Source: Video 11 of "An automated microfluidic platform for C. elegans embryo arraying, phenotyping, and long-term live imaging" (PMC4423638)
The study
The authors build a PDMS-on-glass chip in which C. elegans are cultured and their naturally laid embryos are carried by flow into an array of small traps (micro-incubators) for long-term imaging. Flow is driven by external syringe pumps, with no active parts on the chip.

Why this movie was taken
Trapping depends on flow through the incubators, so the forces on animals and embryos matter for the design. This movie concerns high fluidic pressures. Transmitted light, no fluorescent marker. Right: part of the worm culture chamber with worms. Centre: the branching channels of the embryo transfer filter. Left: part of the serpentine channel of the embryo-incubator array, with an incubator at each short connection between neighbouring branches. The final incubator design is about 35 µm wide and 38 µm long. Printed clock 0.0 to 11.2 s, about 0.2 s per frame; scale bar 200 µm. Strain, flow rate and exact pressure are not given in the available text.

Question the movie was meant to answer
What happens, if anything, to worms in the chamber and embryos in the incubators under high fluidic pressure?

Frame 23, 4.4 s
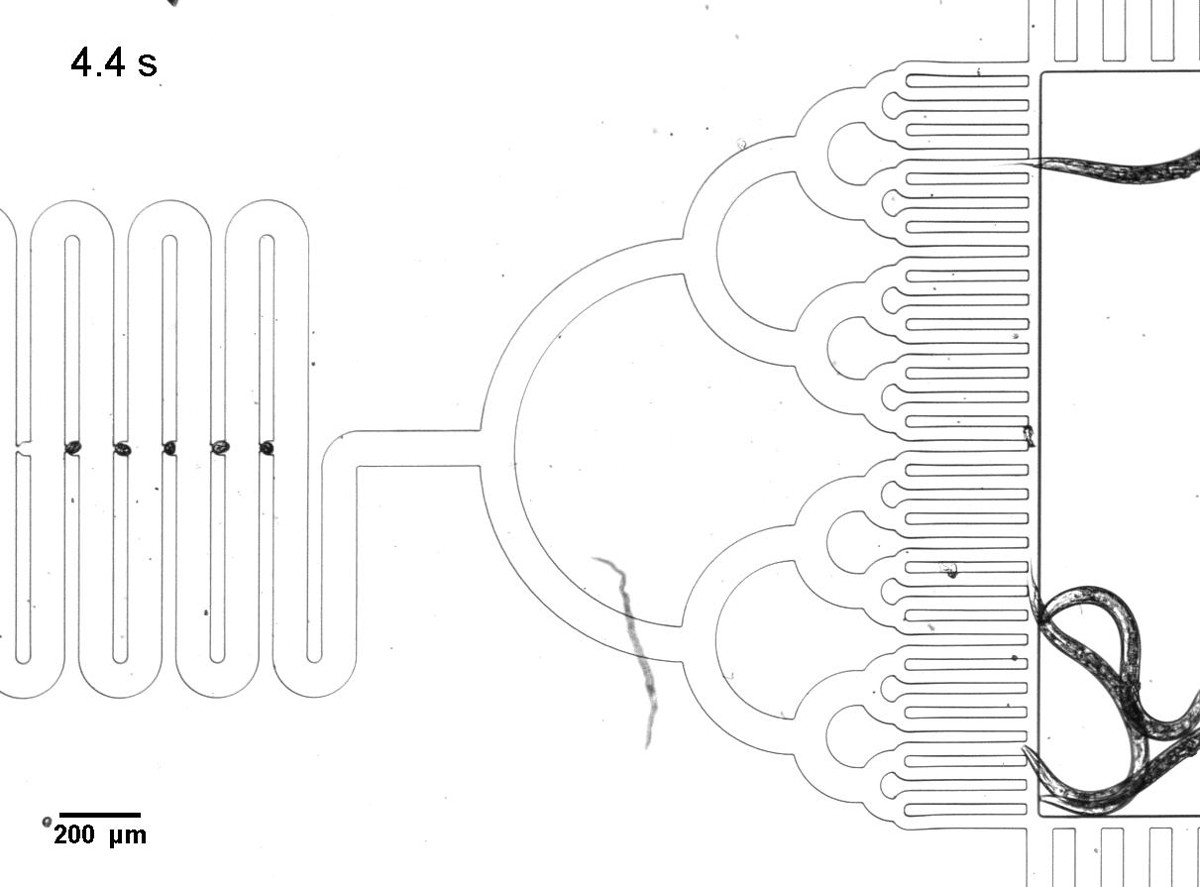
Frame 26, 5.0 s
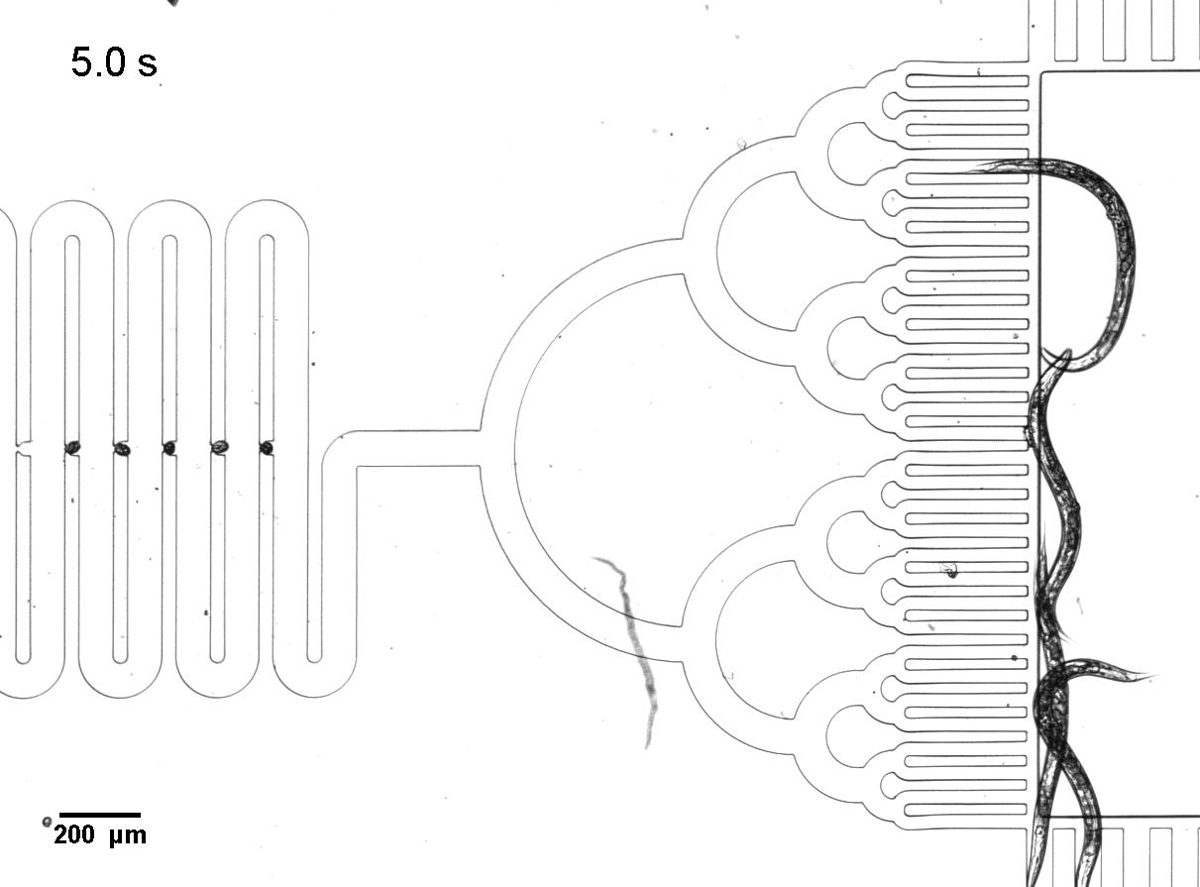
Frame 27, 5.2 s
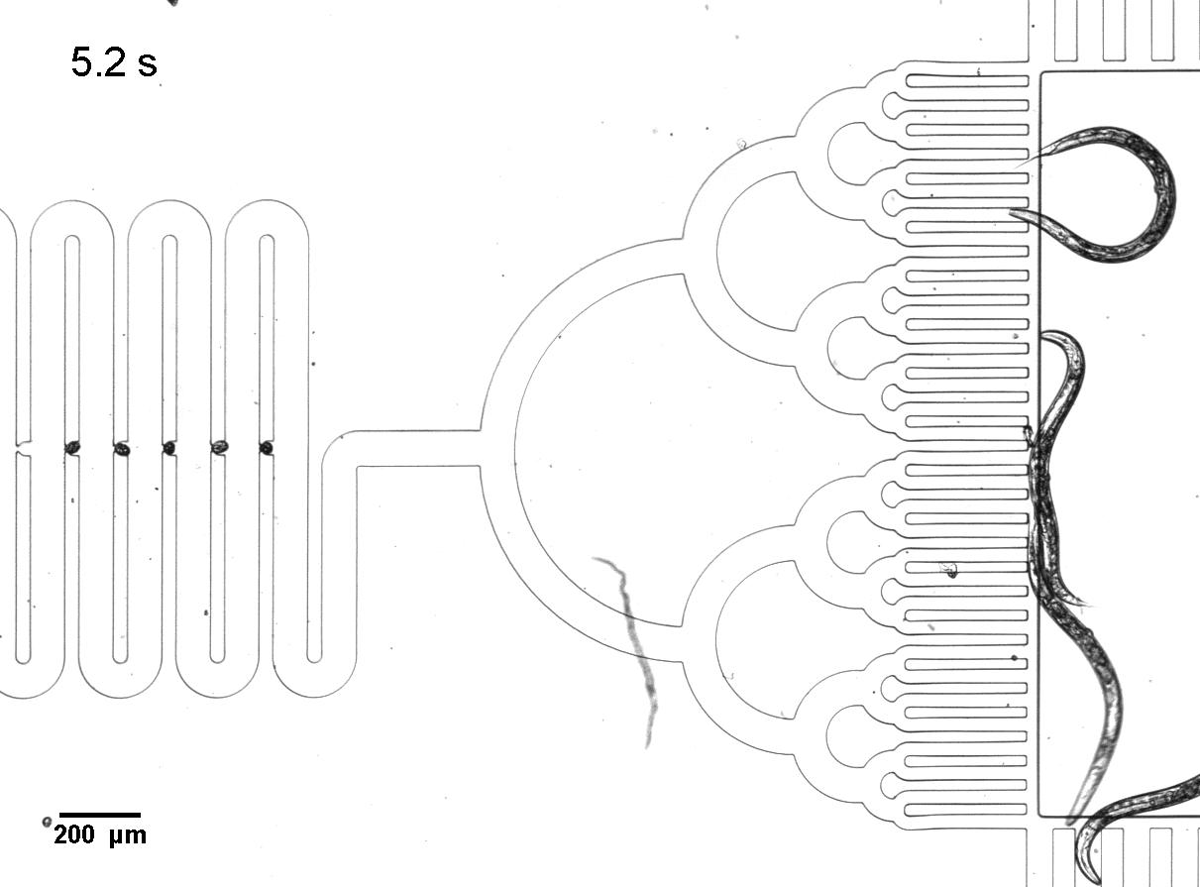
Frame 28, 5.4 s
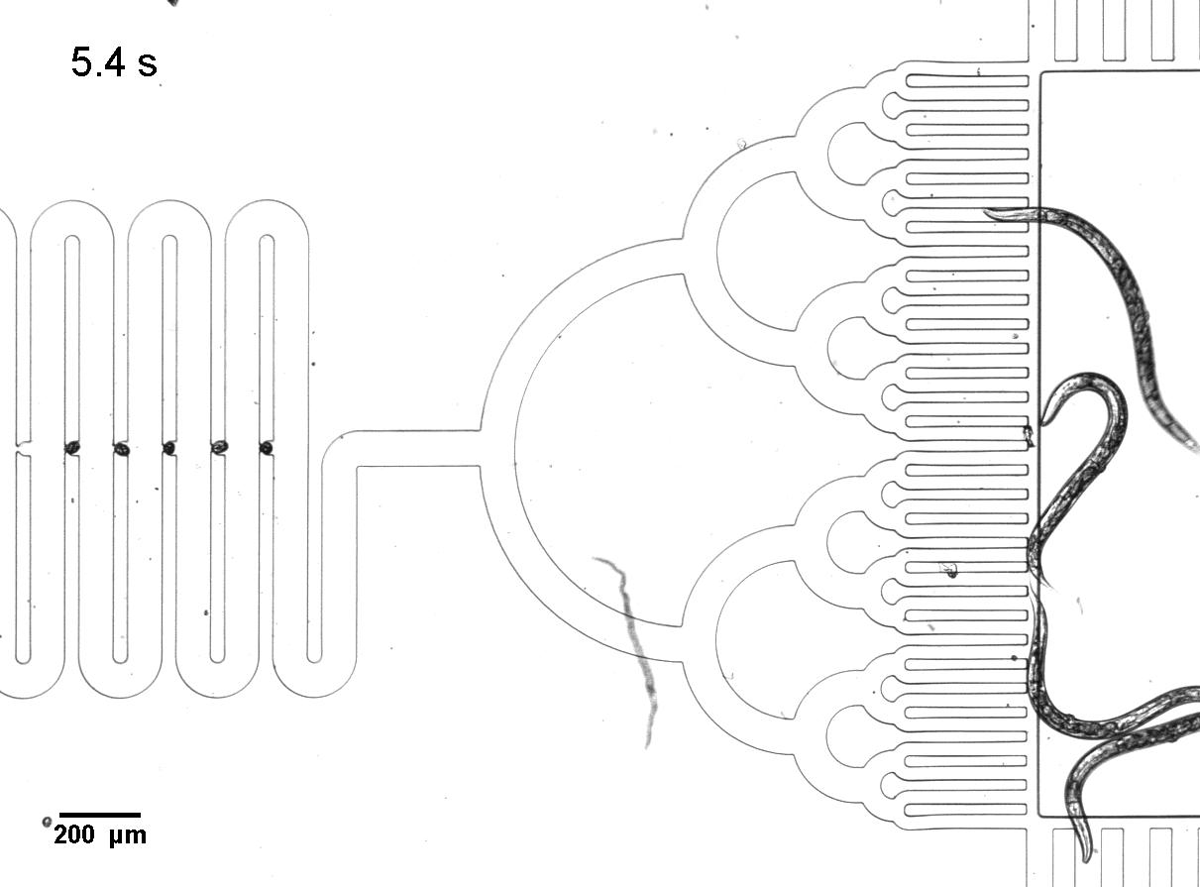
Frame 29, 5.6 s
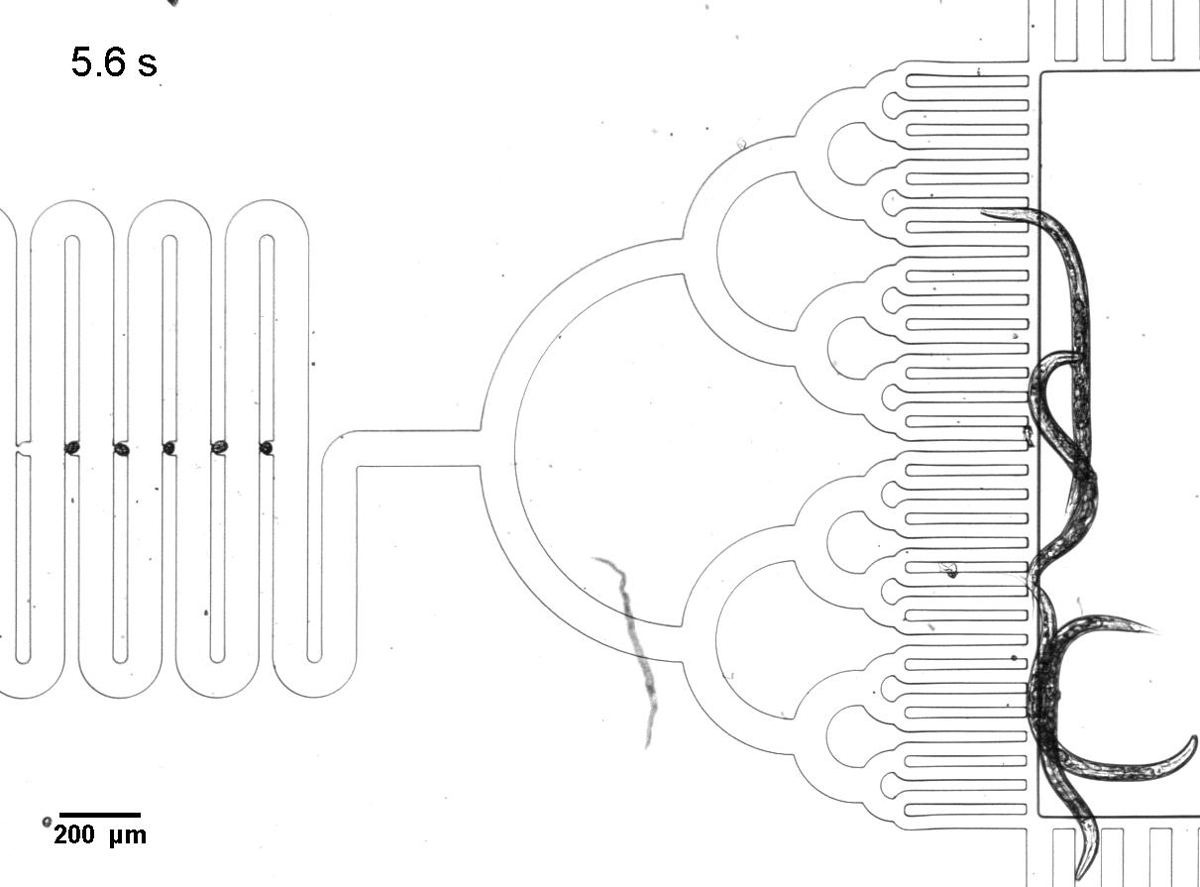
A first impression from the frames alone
Seconds of slow creep precede abrupt loss of each embryo: egg yielding or trap opening?. Notes measured embryos advancing about 2 µm by 5.0 s, 3-4 µm by 6.0 s and 5-8 µm by 7.4 s, with tips protruding, before each vanished between two frames. This slow-then-sudden course fits an egg deforming until its widest part passes the constriction. But the chamber walls bulge over the same period, and soft PDMS is known to deform under pressure, so the outlet itself may have widened or its ceiling lifted. The eggs may therefore be less deformed than the escape suggests. Egg shape is not resolved at this magnification.

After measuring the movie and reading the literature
Worm eggs squeeze out as trap slightly opens
As pressure rises, five of five trapped worm eggs edge into an outlet narrower than themselves for seconds and then vanish through it; a nearby empty outlet widens by only about a micrometre, which points to the eggs changing shape, although neither the egg inside the outlet nor the height of the soft roof could be resolved.

What could not be tested comes first: pressure was never held, roof height is invisible, and the egg inside the outlet is not resolved from the dark lips. The cause is therefore inferred.

What is seen is clear. Five of five eggs sit still for over four seconds and start toward their outlets at frames 23-25. They advance 1.5-2.1 µm by 5.0 s, 2.7-4.8 µm by 6.0 s and 4.5-8.0 µm by 7.4 s, and vanish between frames after 6-10 µm. The first reader's numbers are right; drift cannot explain them. A final speed-up appears in three of five eggs, not all.

Calling this creep goes too far. The soft walls between channels, used as a pressure gauge, begin thinning at the same time and keep thinning. Load and time explain the advance about equally well. In Video 12, eggs in two of three traps examined moved on while their local wall changed little, but neighbours were leaving and the load was not steady.

Does the egg yield or the trap open? One trap is empty throughout. Its outlet and walls open 0.5 µm at the first loss and 0.9-1.2 µm at later ones, with a known test shift recovered. A noisier lip-only measure gave 1.4-3.1 µm. Neither would let an egg 31-36 µm wide through a 12 µm outlet unchanged. In Video 12, all 20 traps empty; traps 20 and 10 show a lobe beyond the outlet with egg still inside. Edges at the neck were no wider before loss than when empty in 12 of 12 measurable traps, a weak test because the empty frames come later, at higher load.

Some measurements do not favour egg yielding. No waist narrower than the lobe is resolved, the minor axis shows no consistent narrowing, and one empty trap stands in for occupied ones. Outlines shorten in five of five eggs without widening. That could be a taller egg under a lifted roof, a tilted egg, or partly threshold choice. Roof lift stays a serious contributor.

The source paper states that eggs of limited stiffness can be squeezed through the drain and cites this movie; none of the figures opened shows it. PDMS widening, egg elasticity and creep into constrictions are known separately. What remains is a time course with a concurrent measure of trap opening, for these five eggs. It is a caution that escape pressure in soft chips mixes egg and chip mechanics, not a discovery.

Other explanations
1. Sideways trap opening as the main cause (about 8%): real, but 0.5-1.2 µm, or about 3 µm by the noisy patch, does not pass an egg over 30 µm wide. Untested in occupied traps.
2. Roof lift as a material contributor (about 40%, can coexist): outlines shorten without widening and side walls darken. Against: area loss depends on threshold; tilt, noted by the authors, looks the same; height not measured.
3. Intrinsic creep in time as a material contributor (about 20%): advance correlates with time (r 0.982-0.999) as well as with load (0.967-0.995), so Video 11 cannot tell. In Video 12 trap 7 the centroid moved 44.3 to 39.6 µm in frames 36-43 while its wall went 31.87 to 31.51 µm; trap 1 replacement eggs also advanced with small wall change. 2 of 3 traps examined hint this way; load was not held and neighbours were leaving.
4. Drift, focus or display artefact (under 3%): drift far below the motion; repeats in Video 12.

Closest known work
Nearest, opened: PMC4423638 (source) reports the same event and blames limited egg stiffness. Left as new: only the time course and the concurrent outlet and wall measurement.
PMC7196560 (opened, passages): indentation of C. elegans eggs, shell modulus 0.12 GPa, widening under load; needle, not constriction.
PMC10673418 (opened, passages): PDMS channel width change with flow versus a stiff polymer; no eggs.
PMC10045894 (opened, passages): spheroids creeping into PDMS constrictions at stepped pressure; different object, held load.
PMC9943735 (opened; search words found nothing on squeezing).
PMC6274506, PMC5605504 (search results only): PDMS bulging; microcapsules through constrictions.

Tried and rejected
Threshold-crossing outlet width failed when lips faded; peak/half-height version returned negative gaps. Lip-only patch is noisy and gave larger opening (reported as a bound). Dark-run egg width was unusable. First Video 12 crop missed the traps. In a check, trap 5 frame 36 and trap 1 frames 48 and 54 were labelled egg but were empty, and egg 5 of Video 11 gave no usable peak pair. Video 12 trap 2 was dropped as a held lobe because the egg changes between frames 34 and 35. Separating load from time in Video 11 failed.

